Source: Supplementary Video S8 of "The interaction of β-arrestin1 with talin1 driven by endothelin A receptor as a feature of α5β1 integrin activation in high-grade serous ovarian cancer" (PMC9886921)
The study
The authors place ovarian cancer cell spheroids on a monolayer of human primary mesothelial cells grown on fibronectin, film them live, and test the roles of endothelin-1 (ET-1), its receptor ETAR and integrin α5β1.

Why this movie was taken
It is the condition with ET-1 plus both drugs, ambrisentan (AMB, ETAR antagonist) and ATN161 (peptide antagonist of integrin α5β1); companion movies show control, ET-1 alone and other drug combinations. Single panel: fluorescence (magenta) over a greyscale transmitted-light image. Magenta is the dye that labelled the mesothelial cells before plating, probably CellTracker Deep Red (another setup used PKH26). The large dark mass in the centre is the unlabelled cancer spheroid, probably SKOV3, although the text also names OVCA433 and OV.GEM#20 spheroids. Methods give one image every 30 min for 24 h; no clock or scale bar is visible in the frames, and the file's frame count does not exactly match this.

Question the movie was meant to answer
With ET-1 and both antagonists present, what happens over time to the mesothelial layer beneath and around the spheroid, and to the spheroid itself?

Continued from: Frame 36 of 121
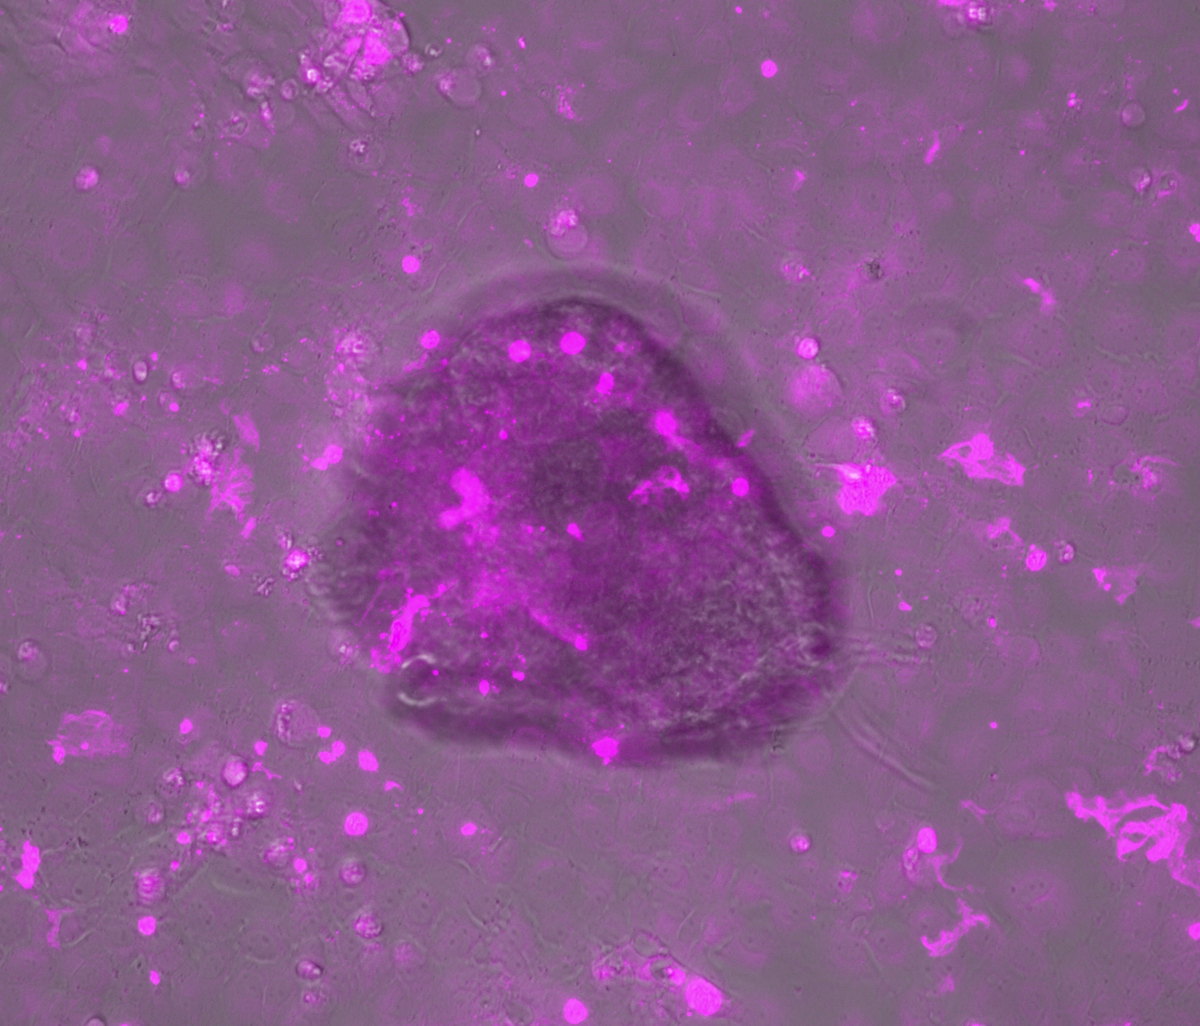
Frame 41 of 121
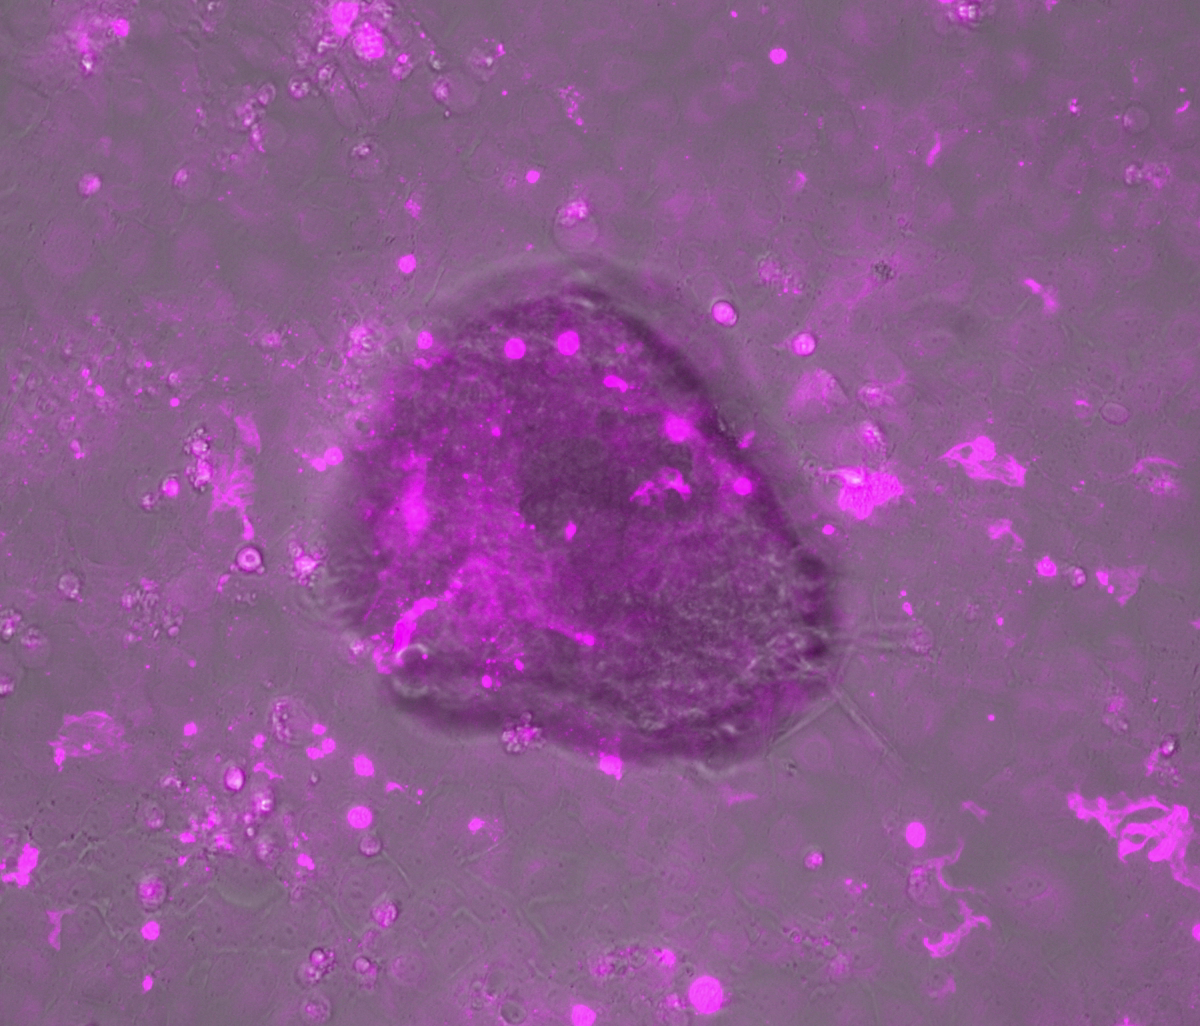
The mesothelial cells under or against the spheroid are rearranging while the spheroid itself barely advances. In its footprint, the compact, lobed labelled body has become a longer, more diffuse streak nearer the flank, and the elongated cell by the lower margin has stretched further inward. Their dye now ends sharply at the dye-poor area in the centre, which has widened by about half again, to about 3.5% of the footprint, without moving. Transmitted light is no weaker there than around it, so absorption by thicker tissue is unlikely. Labelled cells retracting from a local opening in the barrier is now a serious possibility, although rearrangement of labelled cells inside the spheroid could look the same.

The spheroid still has no flattened skirt, and its outline stays cohesive apart from small lobes near the strand-bearing tip. The strands there are straight and sharp again, so the last note's slackening was probably temporary or a focus effect.

A blebbed, labelled cluster has appeared on the lower margin and a smooth round cell by the upper flank, consistent with continuing detachment or death, still scattered through the surrounding layer.

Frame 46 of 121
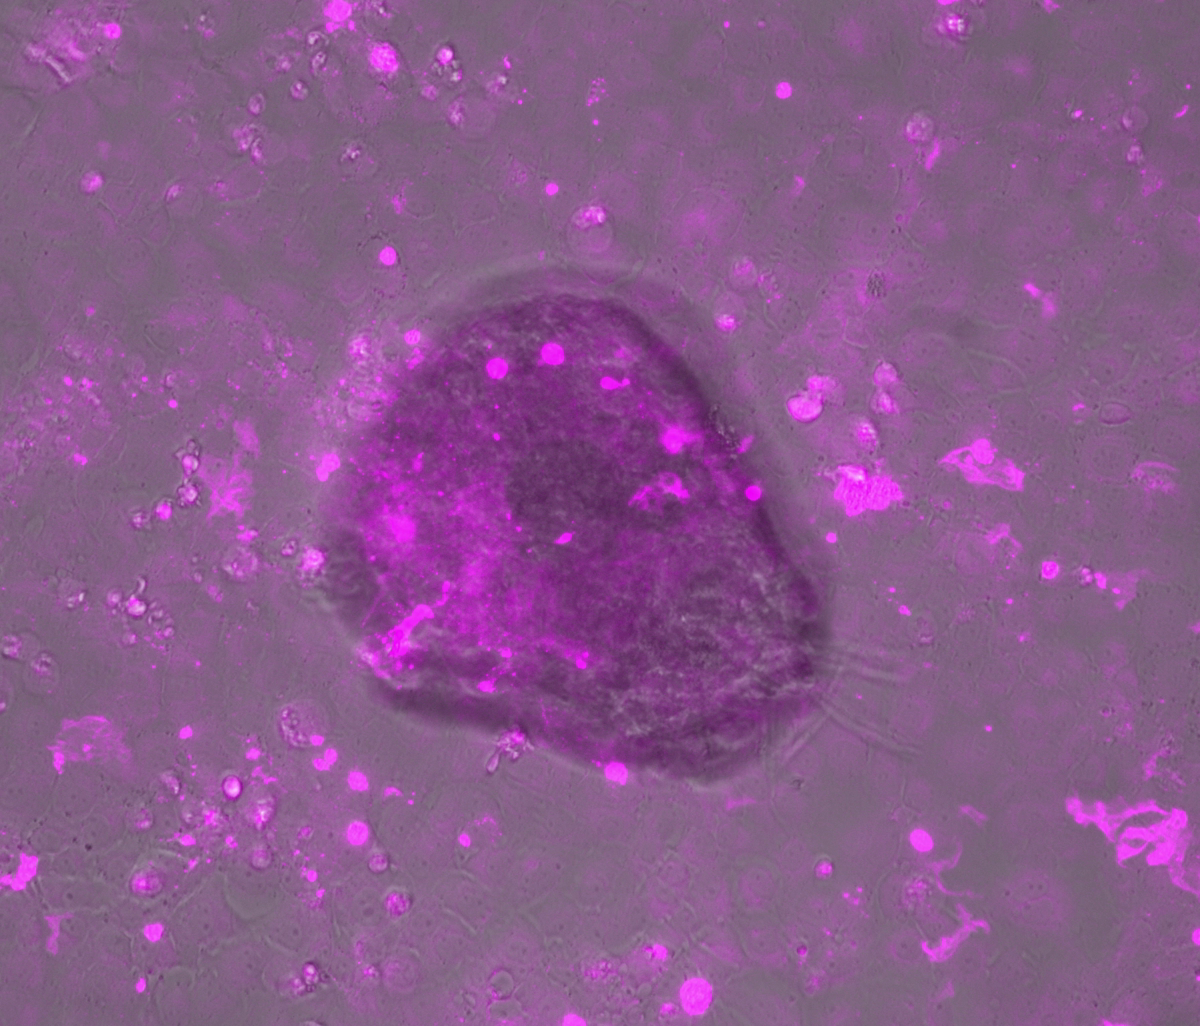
The spheroid is shifting slightly as one mass rather than spreading. It has moved a little toward its lower margin and away from the strand-bearing tip, while labelled cells on the surrounding layer stayed put. Many labelled bodies in its footprint moved the same way, though by unequal amounts. This suggests that they are attached to the spheroid, which may be leaning or crawling weakly while its cells rearrange. An arch-shaped labelled cell near the centre did not move with them, so it probably lies in the sheet below. The lobes near the tip have smoothed, with no flattened skirt.

The dye-poor centre has enlarged again, by about a quarter, to roughly 4.5% of the footprint, and keeps a sharp edge. A slowly widening local opening beneath the spheroid is therefore supported, although labelled cells moving inside the mass could still produce it. The elongated labelled cell by the lower margin has shortened, perhaps retracting, and the rounded outline beside it is no longer distinct.

Outside the upper flank, the smooth labelled cell now has a small, grainy bright remnant beside a large pale bleb. It probably died, adding to the scattered mesothelial death.

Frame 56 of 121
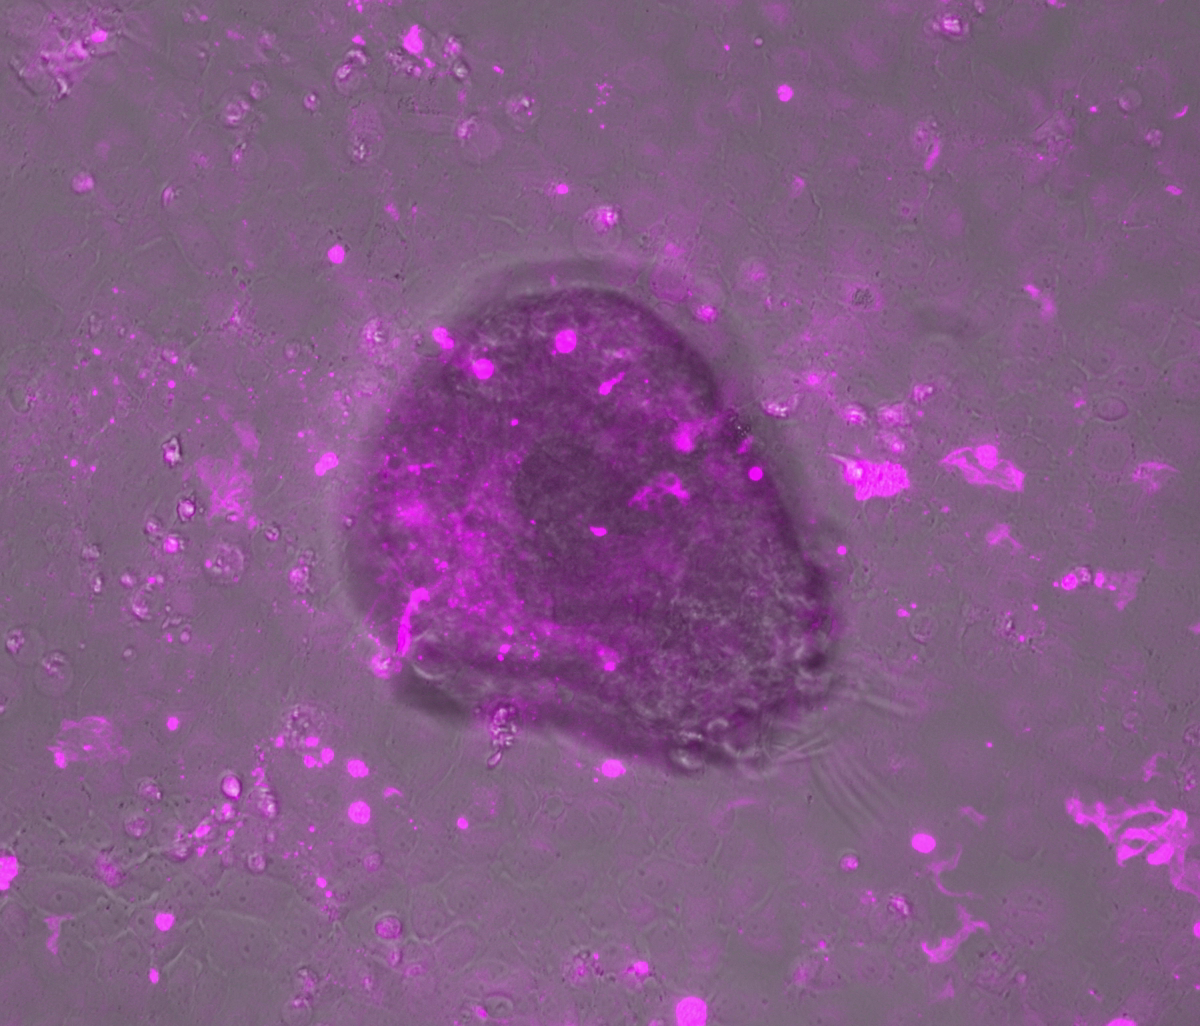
The spheroid is drawing in on the flank that had bulged and frayed, so that bulge was transient rather than the start of spreading. The blebbed cell once against this flank now lies clear of it, and mesothelial dye is still present on the vacated strip, with no hole opened. Cortical contraction is probably rounding the mass again. At the strand-bearing tip, several small rounded lobes have appeared, probably surface cells rounding or loosening, while the strands splay but persist, so some tethering may remain. A small unlabelled, dark granular clump also sits on the upper flank, perhaps loosening or dying cancer cells.

Labelled bodies in the footprint are moving differently: two near the upper rim have separated, one near the centre has shifted toward the tip, and another has barely moved. This favours internal rearrangement over the whole-mass shift suggested last time. The dye-poor centre has stopped widening, at just under 5% of the footprint, so any opening is small and not progressing. Dye has meanwhile dimmed across the footprint and the whole sheet alike, which points to bleaching, dye loss or focus rather than local clearance.

Outside the upper flank, a bright, lobed labelled cell has been replaced by a small, dim remnant, consistent with detachment or lysis.

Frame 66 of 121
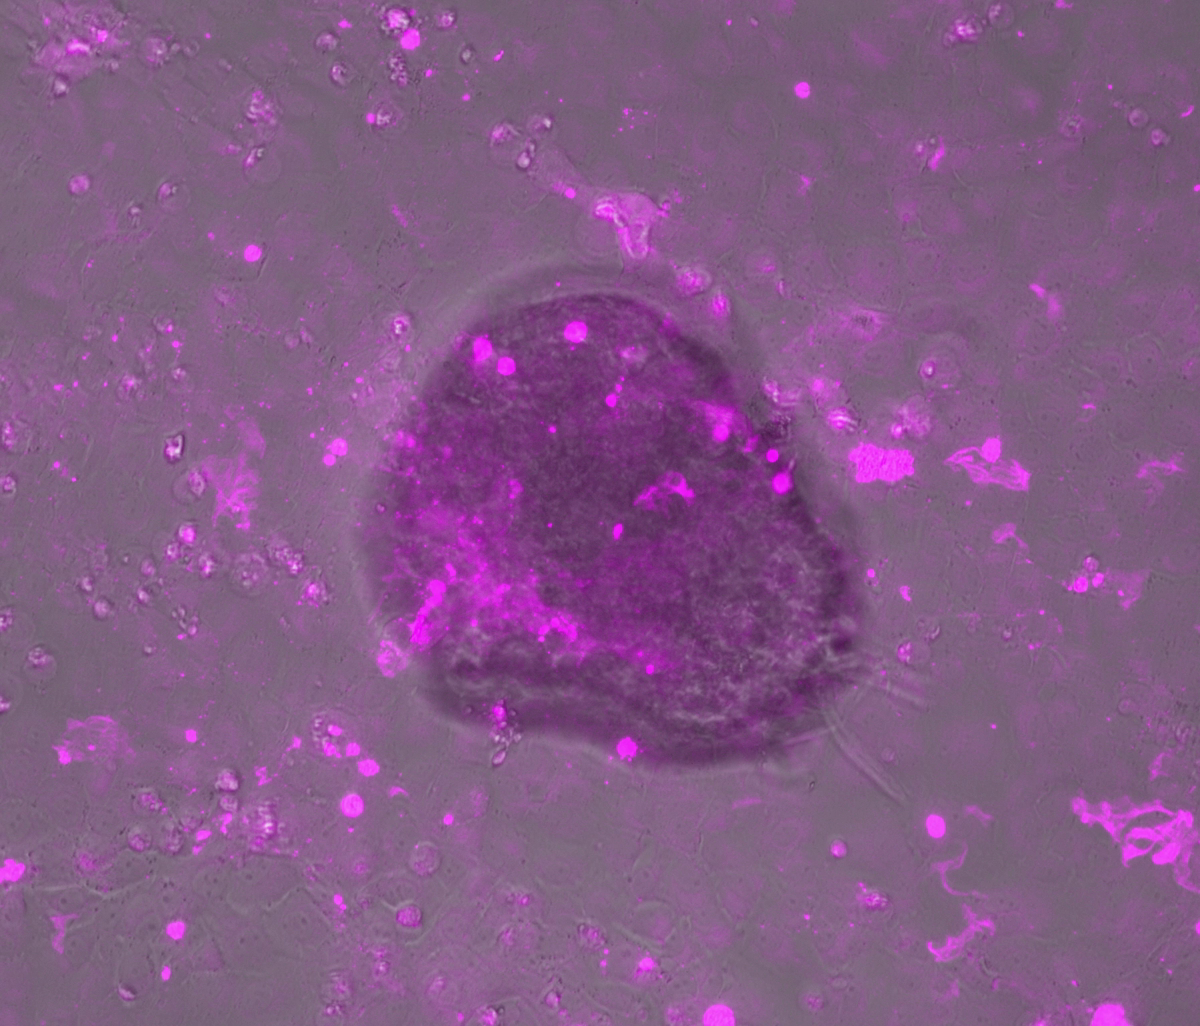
The spheroid is compacting at one end while edging slightly toward its strand-bearing side. Its upper shoulder has drawn in, bringing two labelled bodies there close together, and the small lobes at the tip have smoothed, so those cells were probably rounded only transiently. The strands now look fewer and bundled. They may be tethers that still give weak traction, but no flattened skirt follows. The dark granular clump on the upper flank is larger and protrudes from the margin.

A labelled mesothelial cell has left a bright patch beside the spheroid: it became a teardrop, then a round body at the spheroid's edge. It may have been pulled in by contact or crawled there, so the exchange here is inward, opposite to outward clearance.

Within the footprint, an elongated labelled cell has broken into a round body trailing specks, suggesting fragmentation. Dye has gathered toward the lower flank. The dye-poor centre is no wider but less sharply bounded, so the possible opening has stopped growing and may be starting to fill. The surrounding mesothelial layer remains continuous.

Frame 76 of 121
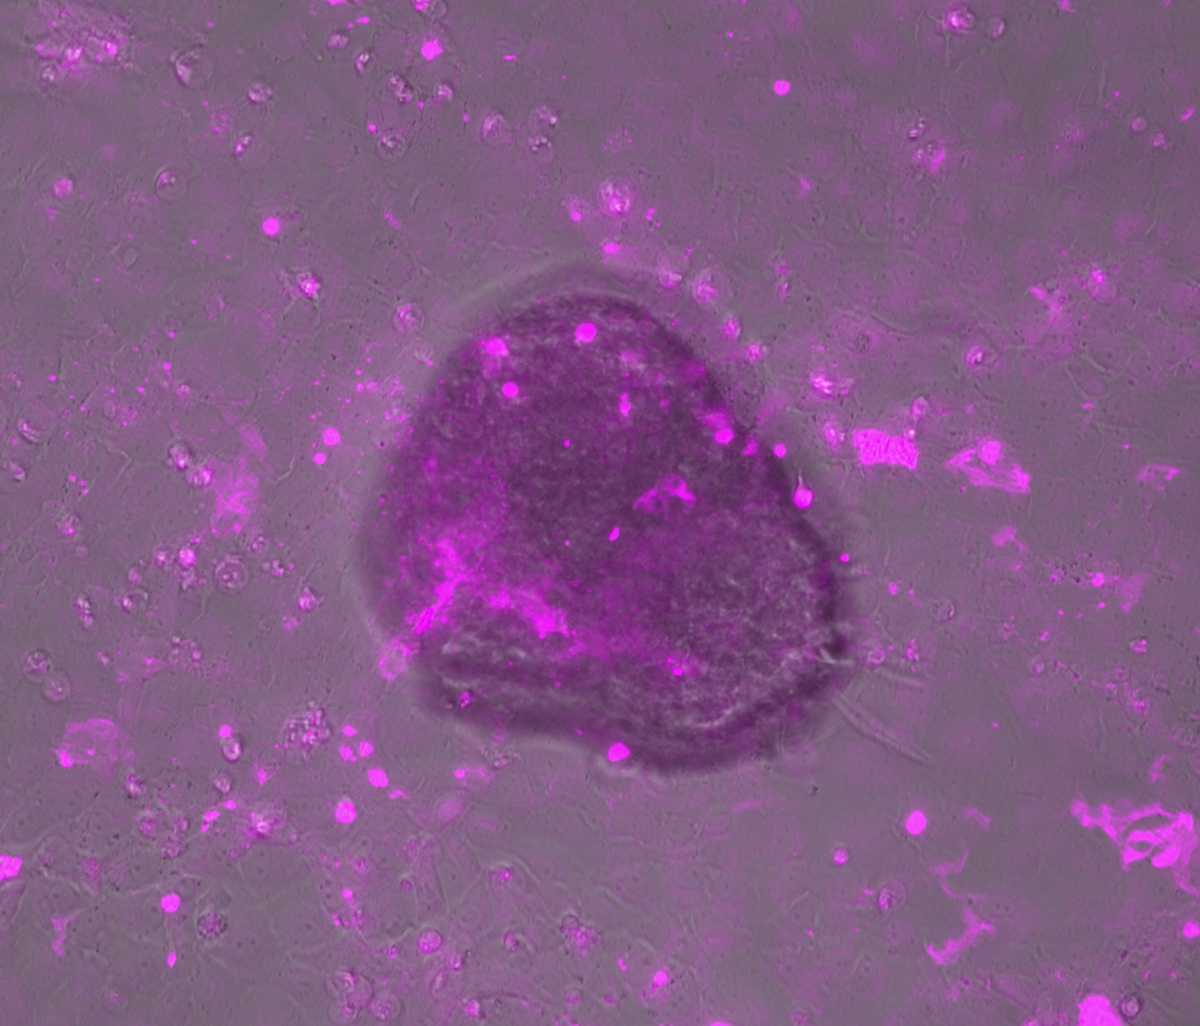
The spheroid remains cohesive and unspread, while labelled cells on and around it keep changing shape. Its upper flank, on the strand-bearing side, has drawn in and straightened as the dark clump there broke up, leaving fine dark grains on the sheet just outside. Loose or dying cells being shed would fit; so would the first thin, unlabelled cells leaving the mass. The strands persist beside the tip, with no flattened skirt elsewhere.

The labelled cell that had reached the spheroid's edge has slid along it toward the tip and now trails a fine tail, perhaps a retraction fibre or stretched adhesion. It is therefore not simply being drawn inward. Within the footprint, the round body trailing specks has become a spindle again, so last note's fragmentation reading was probably wrong; reversible rounding fits better.

Just above the spheroid, a labelled mesothelial cell with a long process has collapsed into a grainy, rounded body and small pieces, probably dying or detaching. Dye still meets the spheroid's margin, and the dim central region has shrunk and lost contrast, so any opening there is closing rather than spreading.

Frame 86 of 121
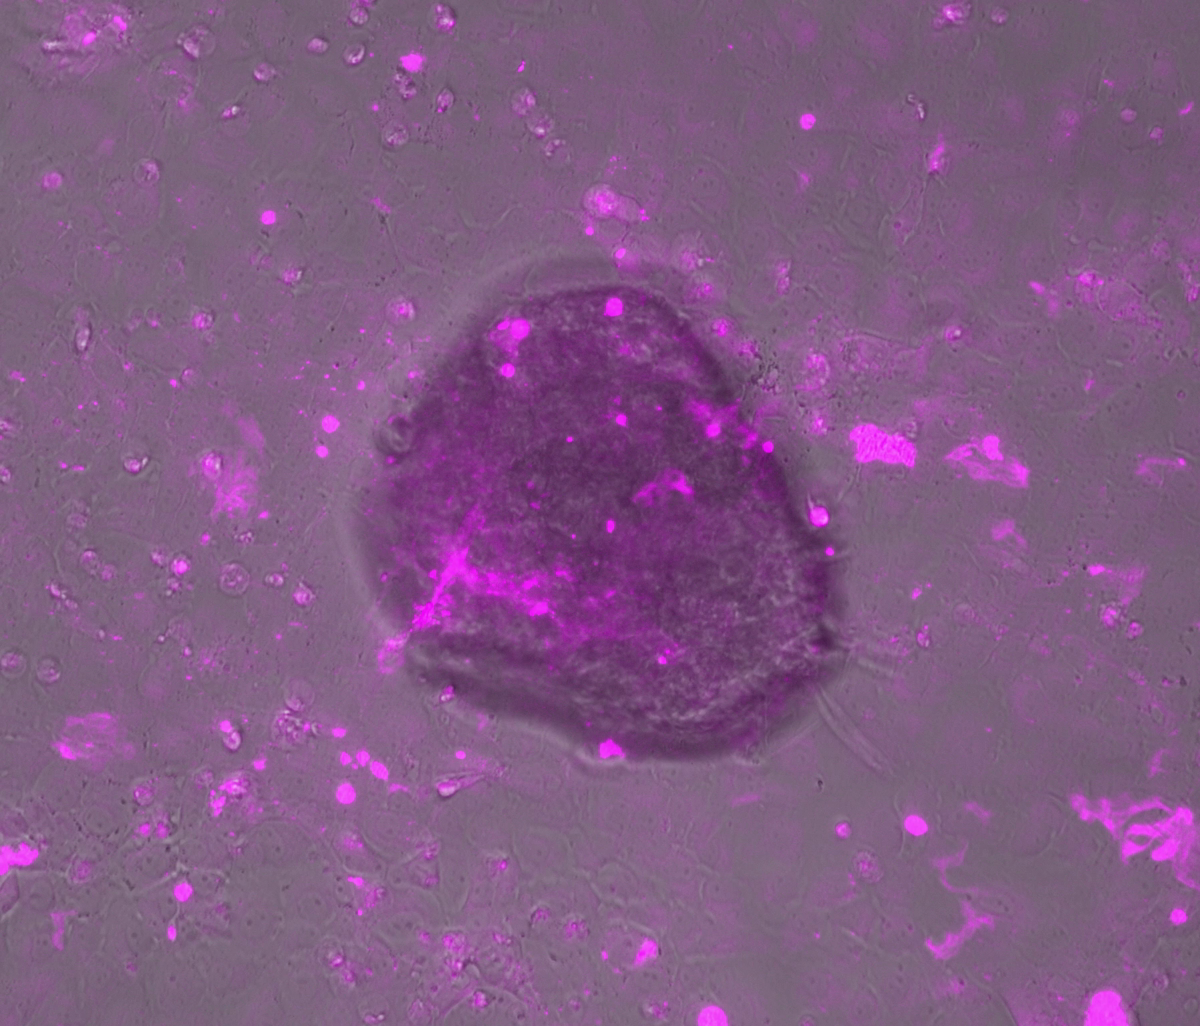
The spheroid is edging as one mass away from its lower flank rather than invading. That flank has drawn in and straightened, the opposite margin has advanced by a similar small amount, and labelled bodies near it moved with it, while its size hardly changed. Weak crawling or leaning of a cohesive mass would fit. A small round lobe has appeared on the far flank, probably a surface cell rounding or loosening. The strands still reach the blunted tip but now bend, suggesting flexible tethers under little tension. Outside the upper flank, the dark grains are more numerous and lie farther from the margin; they may be shed debris or thin unlabelled cells.

Near the lower flank, a diffuse labelled patch has resolved into a sharper, branched streak leading to the labelled cell at the spheroid's edge. Mesothelial cells may be stretching or aligning there under local pulling, though their depth is unknown. The tailed cell has slid farther toward the tip and rounded up, so it remains mobile but weakly spread.

Mesothelial dye remains beside the withdrawn margin, and a spindle-shaped cell is now visible just beyond it. The dim centre is less distinct, so the earlier opening is not expanding and labelled cells may be refilling it.

